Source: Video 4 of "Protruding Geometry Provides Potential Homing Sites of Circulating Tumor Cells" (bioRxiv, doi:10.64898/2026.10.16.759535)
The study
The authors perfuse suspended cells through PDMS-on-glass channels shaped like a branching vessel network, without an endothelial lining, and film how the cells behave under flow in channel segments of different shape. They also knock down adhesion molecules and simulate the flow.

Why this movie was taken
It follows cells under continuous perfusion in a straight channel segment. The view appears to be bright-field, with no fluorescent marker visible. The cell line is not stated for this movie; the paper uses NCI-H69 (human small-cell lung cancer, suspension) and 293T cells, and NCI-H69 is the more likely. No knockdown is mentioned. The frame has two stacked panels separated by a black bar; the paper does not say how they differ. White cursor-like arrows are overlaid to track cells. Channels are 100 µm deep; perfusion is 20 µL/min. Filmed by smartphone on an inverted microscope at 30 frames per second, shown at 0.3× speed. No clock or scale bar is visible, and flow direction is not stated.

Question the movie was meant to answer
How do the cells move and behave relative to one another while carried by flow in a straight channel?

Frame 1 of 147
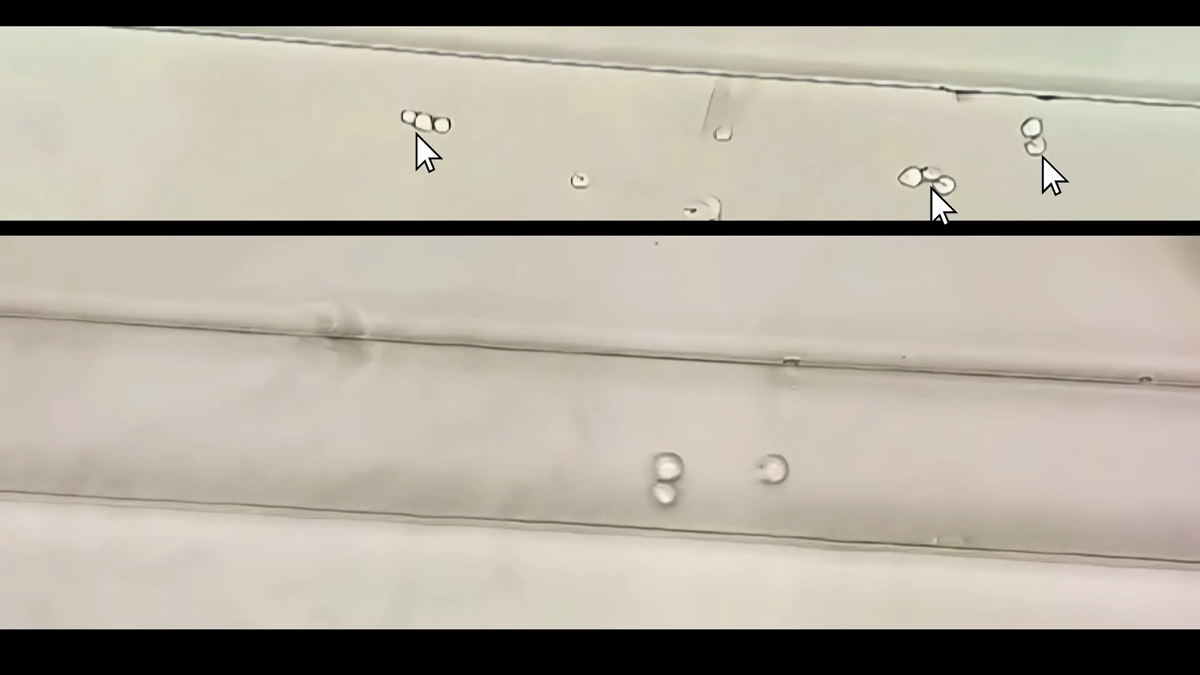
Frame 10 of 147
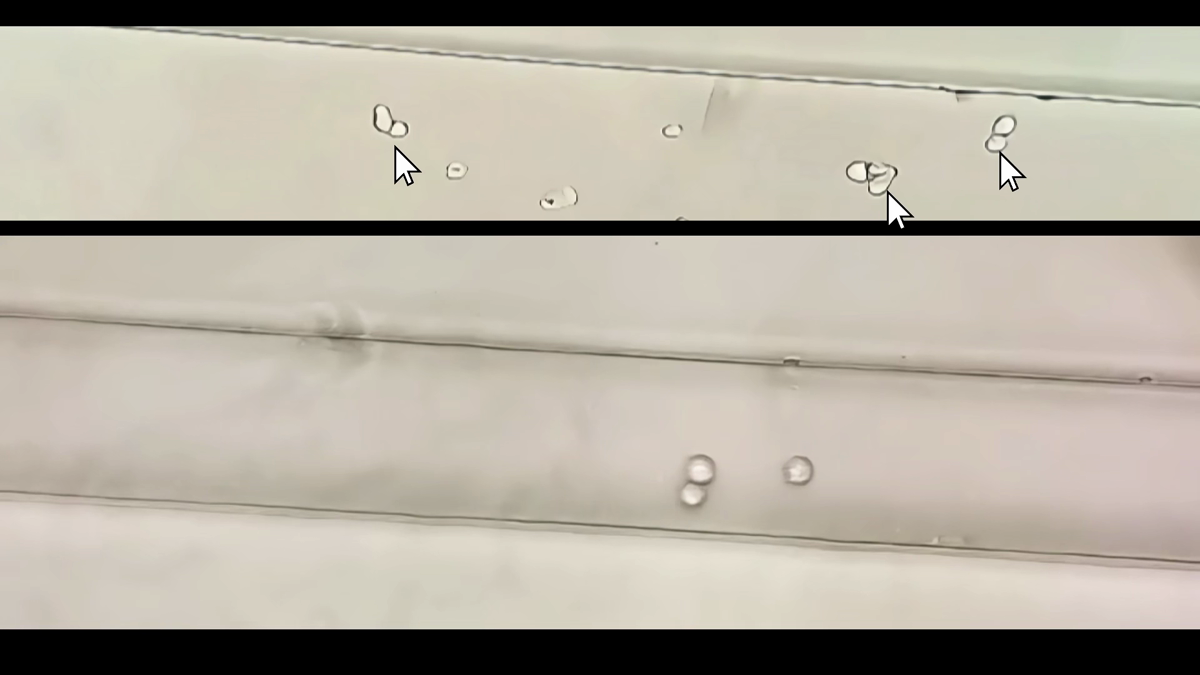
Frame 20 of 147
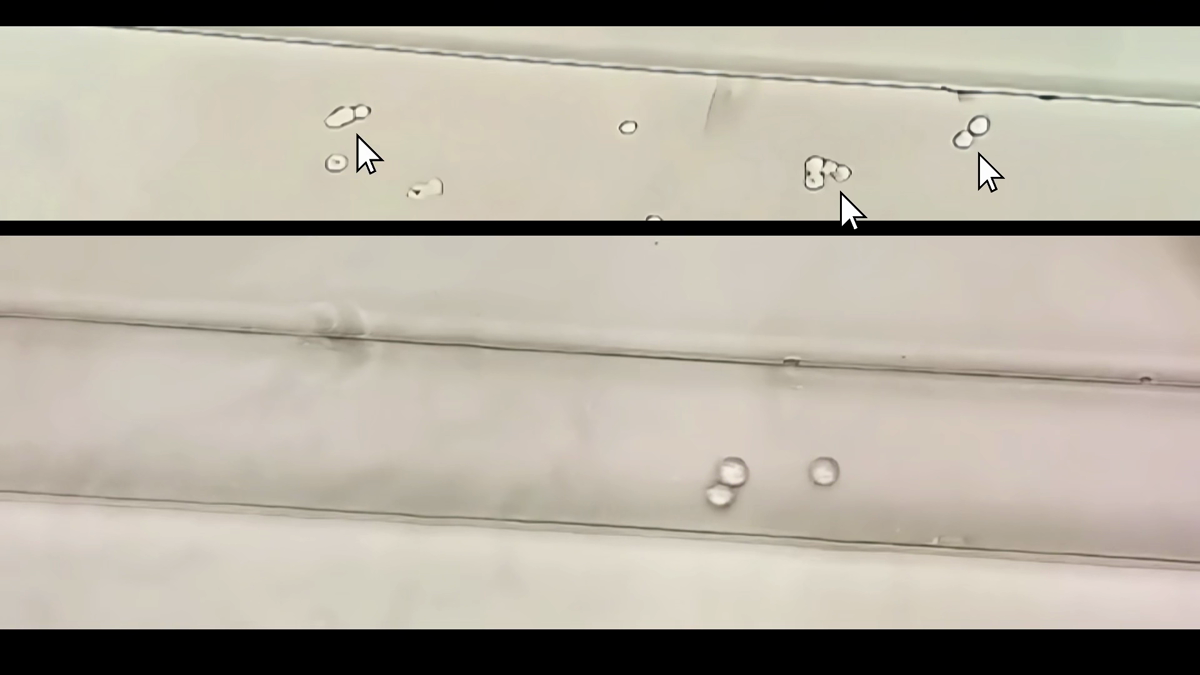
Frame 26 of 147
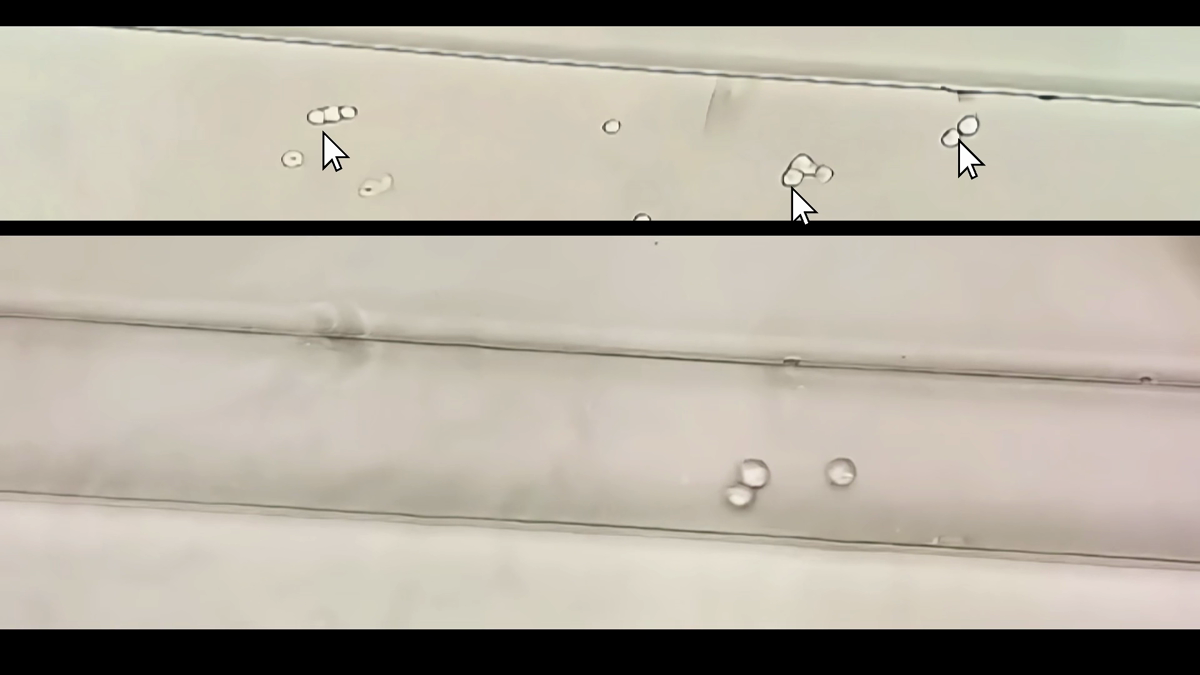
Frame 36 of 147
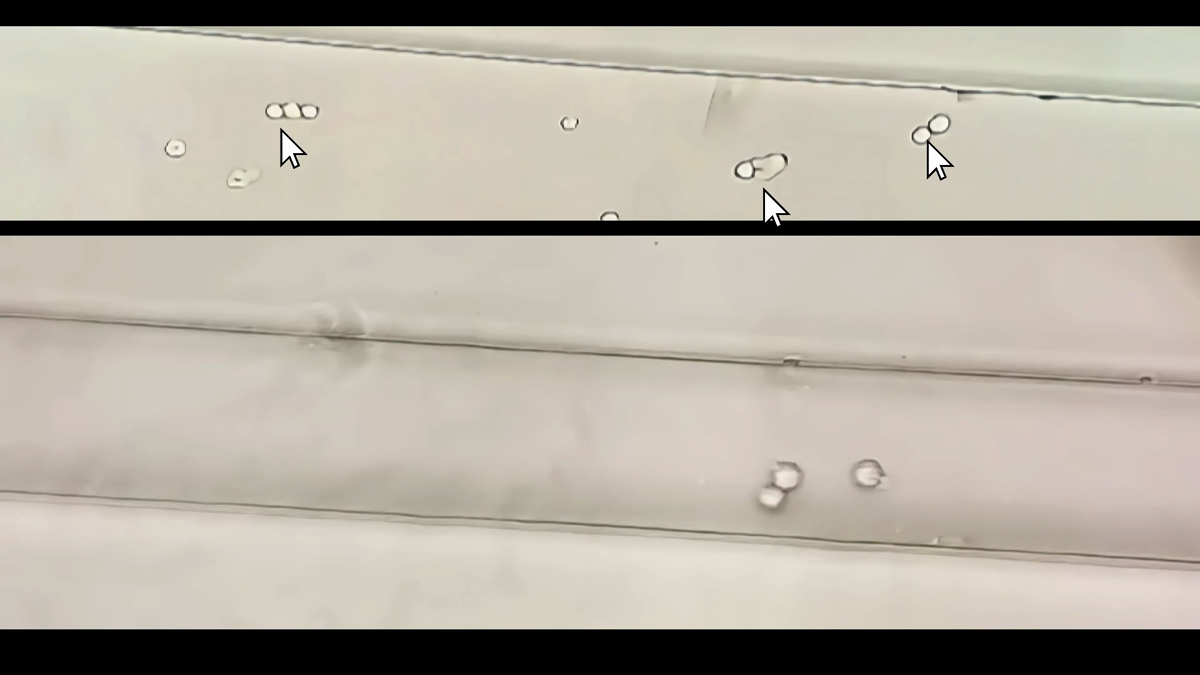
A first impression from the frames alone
All three doublets wobble about the crosswise direction, while the triplet tumbles along the flow. Seen: the near-wall doublet crosses crosswise near frames 60 and 103. The lower doublet does so near 1, 68 and about 126-130. The slow pair does so near 100 and 125. None is seen to align fully with the flow, whereas the triplet spends most of its time flow-aligned. Established: crosswise is the vorticity axis of shear across the channel depth, and wobbling about it is a kayaking or log-rolling orbit. Inference: pairs may drift to, or survive best in, this orbit, where flow pulls least on their single junction. The triplet's junctions are loaded and unloaded at each tumble. Group size could therefore change how strongly junctions are tested by flow. Three pairs is a small sample.

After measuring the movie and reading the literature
Cell pairs paddle like kayaks in flow
In one film, 3 of 3 slow, in-focus cell pairs rock about the crosswise direction while the only straight three-cell chain flips end over end, as fluid mechanics predicts for elongated particles; whether pairs prefer the crosswise pose was not tested.

The tests that would establish the larger claim, fixed pairs and a count of many pairs at inlet and downstream, cannot be run on this film. What follows concerns 3 slow pairs and 1 linear triplet in one movie.

The first reader saw pairs rocking about crosswise while a triplet turned along the flow, and suggested that pairs drift to, or survive best in, the crosswise orbit.

The rocking is real in 3 of 3 slow, in-focus pairs. With arrows masked, the near-wall pair swings about 60 degrees one way and 45 the other, crossing crosswise near frames 6, 63 and 105; a kayaking waveform fits to 5 degrees. The lower pair swings about 35 and -24 degrees (raw) and fits to 3 degrees, though it clearly crosses only once in view. The slow pair was not fitted: it is partly hidden and jostled by a passing cluster. The triplet lies along the flow for most frames and is seen end-on at 70-73.

"All pairs" is too broad. Two fast, blurred, two-lobed objects lie nearer the flow, so the count is 3 of 5 pair-like objects. One fits at 10-21 degrees from horizontal in 10 of 15 frames, with five disturbed fits at 27-66; the other was judged by eye. Neither is proved to be a pair.

The best explanation is passive orbits set by starting orientation. Inertia is negligible according to the paper, and only one to one-and-a-half orbits are filmed, so drift is not expected. Three pairs within 60 degrees would occur about 4% of the time from isotropic starts, but 14% at 70 degrees and about 30% from flat starts (inference). The group was hand-picked.

Some measurements do not fit an ideal orbit. Near-wall half-periods are 57 and 42 frames. The lower pair is foreshortened at one of three near-crosswise passes, and the near-wall pair is not at 100-103. Side-wall shear or the neighbour may explain this; neither was tested. Shear rates depend on an assumed clock that the time stamps in Figure 5C do not match.

The source paper does not report rotation; Figure 5C shows stills of the lower panel. PMC10145537 already shows kayaking and tumbling tumour-cell doublets and a log-rolling triplet at Re 48, leaving only a low-Re instance as new. Other movies were sampled, not tracked.

The rocking motion is confirmed for the counted pairs, and passive orbits are the likely cause. Preference, survival and group-size effects are untested.

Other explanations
1. Drift to, or survival in, the crosswise orbit (first reader). For: 3 of 3 slow pairs appear to stay within about 60 deg; isotropic starts give P 0.35 per pair, about 0.04 for three (product inferred), post hoc. If the slow pair really reached 68 deg, the 70 deg figure applies: 0.52 each, about 0.14. Pairs lying flat at the start would give about 0.30 (inference). Against: 2 of 5 pair-like objects lie nearer the flow; no breakup or downstream change is seen; inertia drives rods towards tumbling (PMC8000912). 6%.

2. Group size sets the orbit. One triplet only. Against: published tumour-cell doublets tumble and one string triplet log-rolled. 4%.

3. In-plane turning from side-wall shear alone. Against: angles reverse. As sole cause 2%; as a contributor to asymmetry, not excluded.

4. Artefact of arrows, compression or held frames. Against: arrow-free images agree. 2%.

5. Pairs held together by hydrodynamics, not bonds. Not excluded; bonding was not tested.

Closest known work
PMC10145537 (opened) is nearest: A549 tumour-cell doublets and triplets in a straight rectangular channel, with a kayaking doublet (Fig 2b), tumbling doublets, a log-rolling string triplet and triplet rearrangement. Same: kayaking pairs and tumbling groups. Different: Re 48 with inertial migration. Left as new: only another instance, at Re below 1.

PMC8000912 (opened): review of Jeffery orbits; in creeping flow the orbit is set by initial orientation, including non-ellipsoidal axisymmetric particles. Particles, not live cells.

PMC7808575 (not opened): CTC cluster disaggregation against wall shear stress; orientation content unchecked.

PMC6481720 (not opened): stretched junctions in suspended doublets.

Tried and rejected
GMM segmentation of the lower pair failed (neighbour and halo merged) and was replaced by bright-centre tracking. Slow-pair fits at 80-96 were rejected because the bar crops the lower cell; fits at 100-103 disagreed (-14, +44) for the same reason. The upper wall slope (-1.4 deg) was a bad line pick; the track was used. Foreshortening was rejected as a clean test because some crosswise passes fail it. The middle upper group shows at least four cells and rearranges, so it was not counted as a triplet. Seven literature searches found no paper on orbit-dependent junction survival; the search covers open titles and abstracts only.

Corrected from the first version: the search count, the sign error in the lower fit, the statement that other movies hold no isolated pairs, and the extent of Methods read.

